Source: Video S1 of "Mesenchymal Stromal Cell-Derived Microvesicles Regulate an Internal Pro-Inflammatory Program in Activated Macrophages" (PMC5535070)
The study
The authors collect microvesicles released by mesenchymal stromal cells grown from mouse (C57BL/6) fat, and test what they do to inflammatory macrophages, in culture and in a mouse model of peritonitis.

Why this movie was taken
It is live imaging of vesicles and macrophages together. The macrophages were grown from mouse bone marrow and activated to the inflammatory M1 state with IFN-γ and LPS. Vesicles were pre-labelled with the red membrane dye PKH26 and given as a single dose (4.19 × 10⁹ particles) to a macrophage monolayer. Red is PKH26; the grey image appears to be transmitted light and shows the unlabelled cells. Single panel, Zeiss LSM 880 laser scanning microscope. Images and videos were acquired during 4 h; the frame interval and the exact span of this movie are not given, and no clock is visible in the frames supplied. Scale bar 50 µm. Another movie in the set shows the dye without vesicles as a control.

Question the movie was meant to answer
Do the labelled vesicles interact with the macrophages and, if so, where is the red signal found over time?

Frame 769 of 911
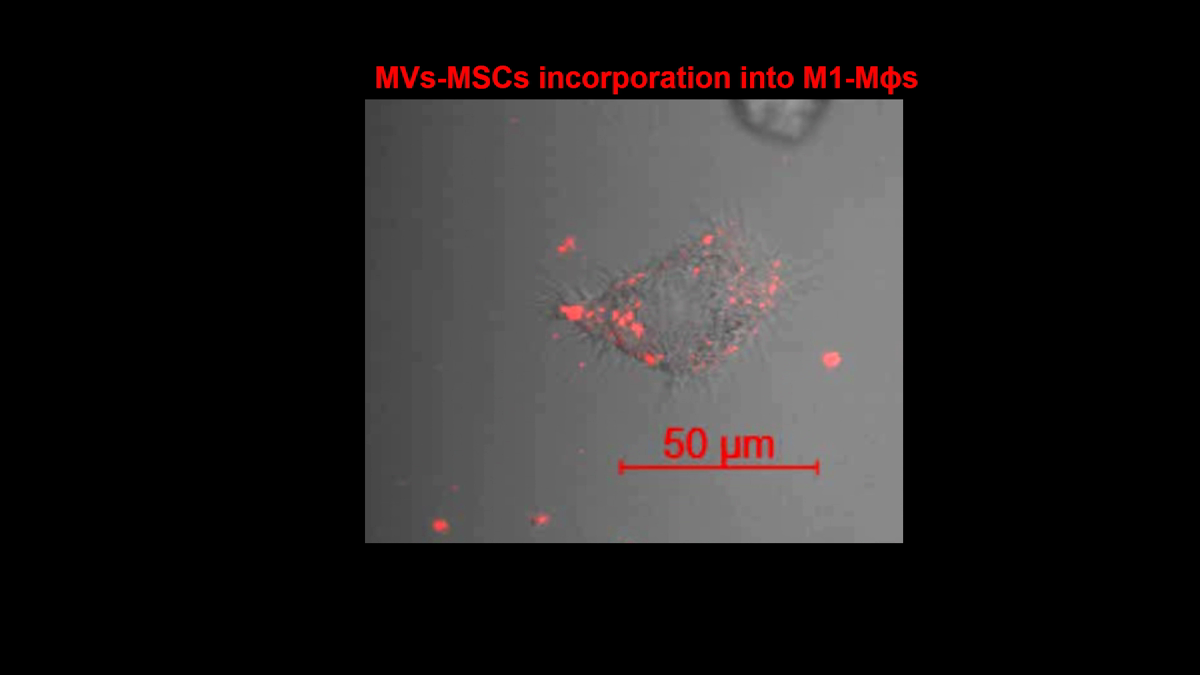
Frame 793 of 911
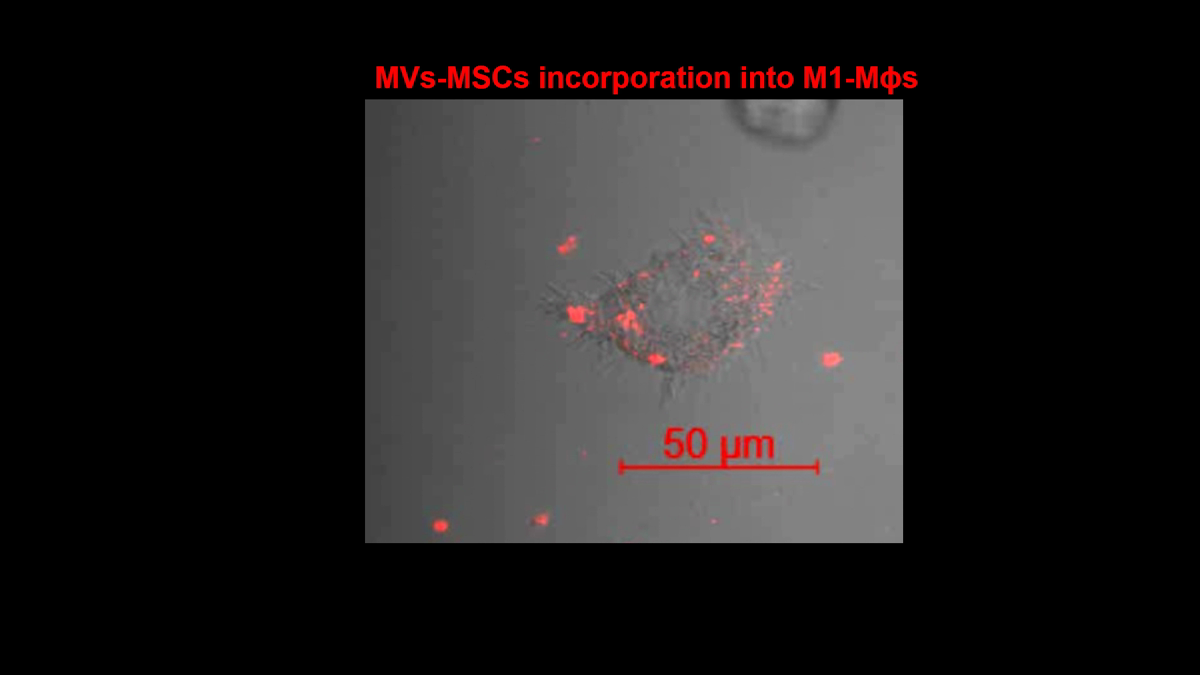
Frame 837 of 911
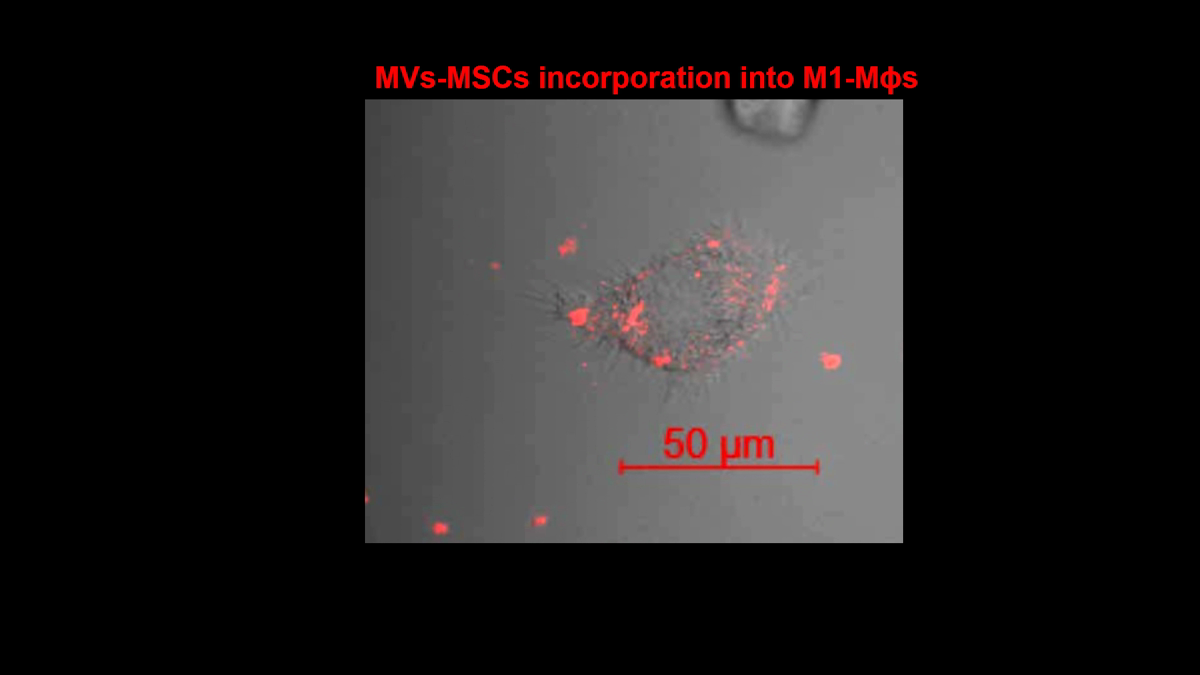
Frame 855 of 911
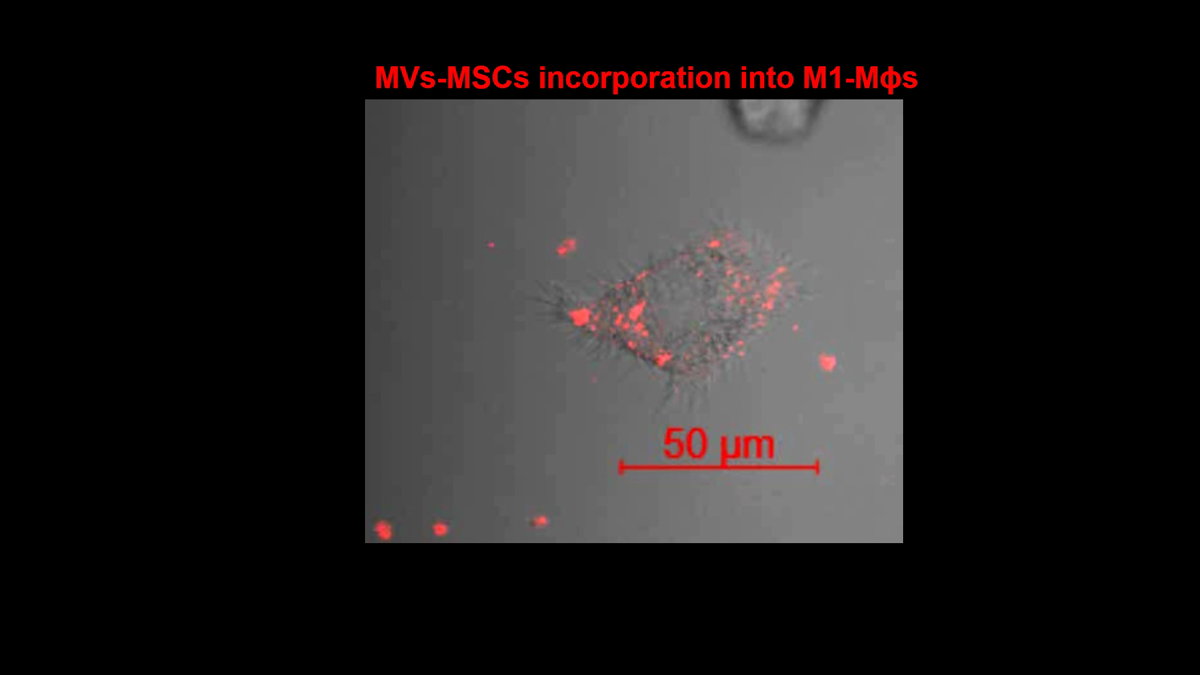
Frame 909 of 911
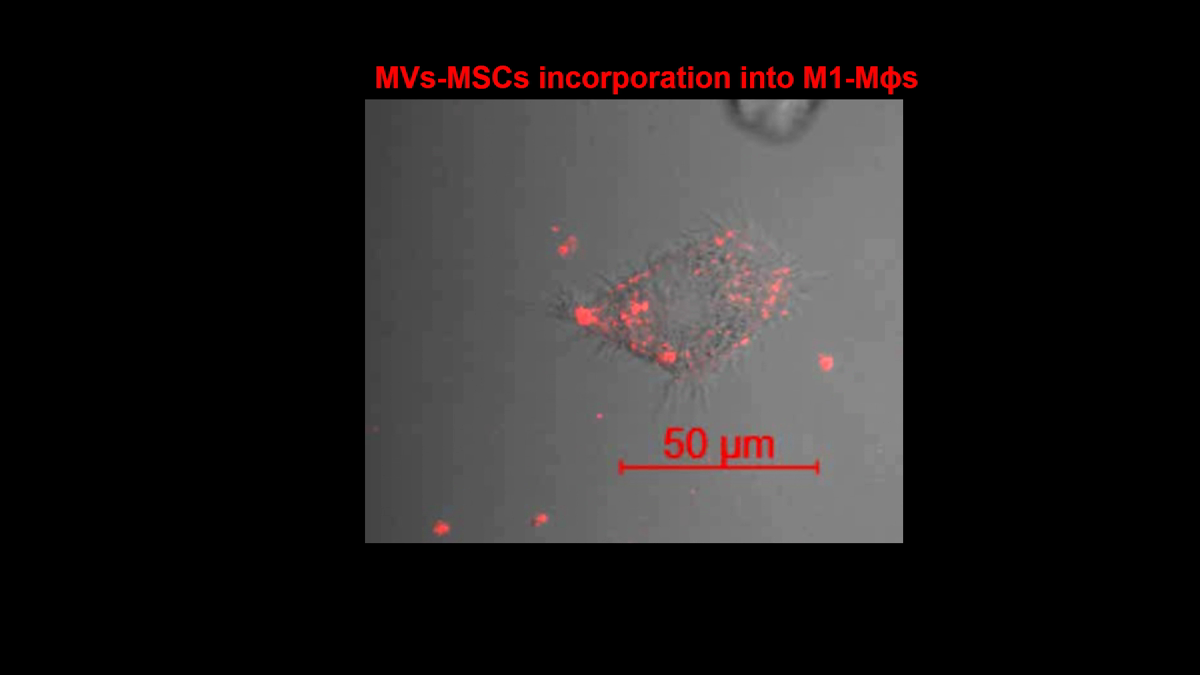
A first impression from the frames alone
One punctum moves to the nuclear rim, stops, and stays parked. Seen: a bright PKH26 punctum below the upper edge moves about 3 µm to the nuclear rim (about frames 717-747), while the spot on the border above hardly moves. A discrete punctum then stays in nearly the same place relative to that border spot at 753, 769, 793, 805, 831, 837, 857 and 883. Known: microtubule-carried endosomes make directed runs and then pause near the nucleus. Inference: run-then-park fits an endosome or phagosome better than a drifting surface particle, and edge retraction cannot explain it. It is the best single candidate for internalised label, though a surface particle or a change of identity between sampled frames is possible.

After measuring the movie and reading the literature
Red speck runs to nucleus, then stays put
In one macrophage, one red-dye speck near the upper cell edge moves about 4 micrometres towards the apparent nucleus in roughly a minute and then stays there for the rest of the movie, as swallowed material carried inside a cell often does, although the movie cannot show whether the speck is inside.

What cannot be tested comes first: the movie has one focal plane, no surface quencher, no organelle marker, no nuclear stain and no inhibitor. That the speck is inside the cell, in an endosome or on microtubules is therefore inference.

What is seen is one punctum in one cell. Below the upper edge of the macrophage, a red speck moves between frames 721 and 749 to the rim of the smooth central zone, presumably the nucleus, and stays there to frame 909. The net move is 4.6 µm after stage correction (3.7 µm with smoothed endpoints), fairly straight, in two bursts. The border spot, fixed debris and the nuclear centroid each move less than about 0.8 µm. Of 26 puncta followed through the same interval, only this one moves 3 µm or more. It is then confined within 0.55 µm rms. It is parked relative to the substrate and nucleus; the border spot itself slides 3.6 µm away to the right.

Identity is good but not perfect. Forward tracking reaches the same endpoint in 21 of 27 settings; the other six, all with the tightest step limit, lose the spot. One step is ambiguous and there is a small satellite spot. The shuffled-step test (p = 0.0015) is uncorrected for choosing one of 92 tracks.

Transported endosomal or phagosomal cargo is the best reading, at about 72%. Evidence against it should be stated: a dark transmitted-light feature beside the speck during and just after the run is not sustained, and most small phagosomes in the closest macrophage study do not stay near the nucleus. A surface particle in a very local flow remains possible, since only two other spots lie within 8 µm. Dye particles can mimic vesicles, although the dye-only movie has no red puncta in 37 sampled frames.

The behaviour is not unique. In this cell 7 of 92 long tracks meet a run-then-stop rule, and in the second vesicle movie 11 of 91 do after correction for cell motion, direction unchecked.

The paper reports attachment and cytoplasmic incorporation and shows this cell in Figure 2A, ending just before the run; its supplement gives only a dosing scheme. The nearest paper opened, PMC9982592, already describes run then perinuclear confinement for vesicles in endothelial cells. What is left as new is one example in this vesicle and cell pair, roughly a minute long at 4-5 µm per minute on an inferred clock.

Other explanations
1. Surface particle swept inward by actin or membrane flow, about 0.15. For: no depth information; 4-5 µm/min is not too fast. Against: 25 of 26 puncta did not make such a move, including those at 4.1 and 7.6 µm. Only those two lie within 8 µm, so a very local flow is not excluded.
2. Two puncta joined, about 0.1. For: satellite at 715-727, ambiguous step at 737, and 6 of 27 tracking settings lost the spot. Against: 21 of 27 reach the same endpoint; continuous by eye.
3. Edge retraction, nuclear displacement or stage drift, about 0.02. Against: each ≤0.8 µm.
4. Change of focus, about 0.01. Against: border spot brightness is flat.
Label caveat (applies to all): the cargo could be a PKH26 dye-protein particle, which THP-1 cells take up and which looks the same (PMC12087298). The red-free Video S2 argues against it, but its preparation was not found in the passages read.

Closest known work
Nearest: PMC9982592 (opened): quantum-dot tumour vesicles in endothelial cells show slow-fast-slow transport, a fast run (0.34 µm/s) to the nucleus then confined perinuclear motion, with inhibitors. Same: run then confinement of single vesicle-derived spots. Differs: cell, vesicle, label, many tracks, faster.
PMC5719076 (opened): phagosomes in J774 macrophages; dynein-dependent centripetal transport; 2-3 µm ones end near the nucleus, most 1 µm ones do not stay. Differs: IgG beads.
PMC12087298 (opened): PKH26 non-vesicle particles taken up by THP-1 cells.
Abstracts only: PMC9512794, PMC4752818, PMC4930482, PMC4598952 (macrophages engulf MSC microvesicles).
Left as new: only the same itinerary in this vesicle/macrophage pair, n = 1.

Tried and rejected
Drift, nuclear and edge motion: measured, rejected. Coherent local flow: 1 of 26 moved. Companion DIC vesicle: dark feature at 737-757 only, not sustained, so not used as proof. First Video S2 count (24-31 'puncta') was the scale bar; 0 when excluded. First Video S3 count (29 of 119) included the bar region and cell crawling; redone as 27 of 91 raw, 11 of 91 corrected. Run-then-stop rule in the main movie: 7 of 92 long tracks; 6 go inward and 1 outward, but the 4 before frame 601 used an approximate fixed centre, so only 713, 723 and 747 (-2.8, -3.9, -5.0 µm) are trusted. Backward track before 711: not used.

